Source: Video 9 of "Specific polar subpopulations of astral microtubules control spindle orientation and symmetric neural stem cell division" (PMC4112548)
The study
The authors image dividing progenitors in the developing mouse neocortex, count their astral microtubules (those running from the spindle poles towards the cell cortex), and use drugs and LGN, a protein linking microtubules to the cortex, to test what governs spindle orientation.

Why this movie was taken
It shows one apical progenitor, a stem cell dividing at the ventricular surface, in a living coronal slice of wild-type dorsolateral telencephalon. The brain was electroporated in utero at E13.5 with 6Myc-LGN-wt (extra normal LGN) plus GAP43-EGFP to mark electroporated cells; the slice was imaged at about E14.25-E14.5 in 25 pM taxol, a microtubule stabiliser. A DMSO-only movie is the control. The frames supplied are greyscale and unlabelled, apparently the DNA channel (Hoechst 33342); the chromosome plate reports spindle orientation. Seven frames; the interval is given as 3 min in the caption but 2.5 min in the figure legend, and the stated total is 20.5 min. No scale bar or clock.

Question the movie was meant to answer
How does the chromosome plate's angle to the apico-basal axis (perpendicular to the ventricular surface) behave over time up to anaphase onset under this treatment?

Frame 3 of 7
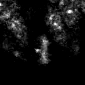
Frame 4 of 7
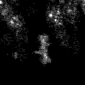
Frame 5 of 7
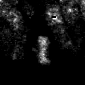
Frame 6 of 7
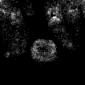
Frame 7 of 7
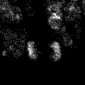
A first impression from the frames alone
The ring may be in-plane early anaphase rather than a face-on metaphase plate, so no quarter turn would be needed. Seen: by eye, the two lateral edges of the frame 6 ring lie almost where the two chromatid sets sit in frame 7, and plate, ring and sets share one centre. The apico-basal DNA extent also shrinks in order, from plate to ring (about four fifths of the plate) to sets (about two thirds), symmetrically from both ends. Inference: two sister sets bowing apart along an unchanged spindle axis, with peripheral arms still trailing at the basal and apical ends, could look like a closed ring with a hollow midzone. The notes considered only early anaphase seen end-on or obliquely. This reading avoids two fast quarter turns and explains why the axis before and after is the same. Against it, DNA is fairly even around the ring and thick at its apical side, and a hollow rosette is the known face-on look of many metaphase plates. Both remain open, and the planar-rotation conclusion depends on which is right.

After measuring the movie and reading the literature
DNA ring is early anaphase, not rotated plate
In this one cell, the hollow DNA ring seen one frame before the chromosome sets stand apart is best read as the sets already pulling apart with their arms trailing, and the paper's own figure labels that frame as the start of separation, so no quarter-turn swing of the spindle is needed.

A stem cell dividing at the ventricular surface lines its chromosomes up in an edge-on plate, and in the last frame shows two parted sets. Between them comes a single frame with a hollow ring of DNA. If that ring were a metaphase plate seen face-on, the spindle would have had to turn ninety degrees and back within two frame intervals. The first reader suggested that anaphase is instead already under way in the image plane.

The tests that would decide this, spindle poles, kinetochores or the original z-planes, cannot be run on these frames. What can be measured bears out the observation in this one cell. Plate, ring and the midpoint of the sets share one centre within a pixel. The apico-basal extent is 28-30 pixels through metaphase, then 23, then 18-20, shrinking from both ends. A plate turning about the apico-basal axis should keep that length. The ring's outer edges lie on the later sets' centroids; its wall peaks lie four pixels inside, about 4.8 um apart, then 6.9 um for the sets.

A ring or disc appears at the metaphase-anaphase step in 4 of 6 cells, and is followed by parted sets in 3 of 6; Video 8 ends on its ring. Videos 4 and 5 show none. One of these cells, in Video 6, had neither taxol nor added LGN, so the look does not require them.

Several measurements do not help or go the other way. The ring is only slightly brighter at its sides, and this fails in Videos 7 and 8. Its apical wall is thick, so some tilt in z is possible. The shortening in Videos 6 and 7 is too small to count, because a broad figure earlier in Video 7 was also a little short. Total DNA signal failed its control.

The mechanism is inference. In human RPE1 cells, sisters of a large chromosome can be 7 um apart at their kinetochores and still 1 um apart at their telomeres, because kinetochores lead and arms follow. Arms trailing at the rim would close the ring.

The source paper carries most of the weight. Figure 8F labels this very frame anaphase, 0 min, with the vertical plate axis drawn through the ring, and Figure 8C-E stages the other three likewise as anaphase. The authors had z-stacks, say angles were checked along them, and acknowledge rotation about the apico-basal axis. They do not explain the ring in the passages read.

The alternative is therefore very probably right for this cell (about 85%), but it restores the authors' own reading and corrects an earlier note; little is left as new.

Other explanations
1. Early anaphase clearly oblique in z (about 8%; grades into the best explanation). For: thick apical wall. Not excluded without z-planes.
2. Face-on metaphase rosette after a quarter turn, then a turn back (about 5%). For: hollow rosettes are a common face-on look; rotation about the apico-basal axis is acknowledged by the authors ('Side' view); DNA is only mildly uneven round the ring. Against: needs two ~90 deg turns in 5-6 min returning to the same axis and centre; rotation about that axis should keep the apico-basal extent, which falls 18%; the authors stage the frame as anaphase. A toy simulation predicted a 1.7-2.5x signal rise for a face-on disc at 2.5-4 um section thickness, against 1.12x seen, but thickness is unknown and the Video 7 broad-to-edge-on change moved signal only ~10%, so this does not count.
3. Artefact: splice, focus or different cell (<1%). Same centre, neighbours persist, no duplicate frames. Small black/white blocks in a neighbour nucleus lie outside the ring.

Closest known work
PMC4112548 (opened): same cell and frame, staged as anaphase onset with unchanged axis. All that is left as new is spelling out why that frame looks like a ring. PMC11346515 (passages opened): RPE1 volume EM; kinetochores far apart while telomeres stay close in early anaphase, the geometry proposed here; different cell type and method, no ring described in passages read. PMC5372008 (passages opened): review, kinetochores lead, arms follow; no neural cells in passages read. PMC4058081 (searched, no passage matched, so not read): spindle orientation in apical progenitors. Haydar et al. 2003 not opened; known only through the source's citations.

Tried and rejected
Integrated DNA as a face-on versus in-plane test: depends on unknown section thickness, and the Video 7 control changed only ~10%; not counted. Two-fold angular asymmetry as a general signature: Video 9 p 0.01, Video 6 p 0.04, Video 8 p 0.15, Video 7 p 0.68; not general. Apico-basal shortening as a general signature: clear in the main movie and Video 8, too small in Videos 6 and 7 given the Video 7 broad-figure control. Hollow shape: long axis about 20 deg from vertical in the main ring but along the horizontal in Video 7; not usable. Literature searches found no paper describing this ring look in neural progenitors.

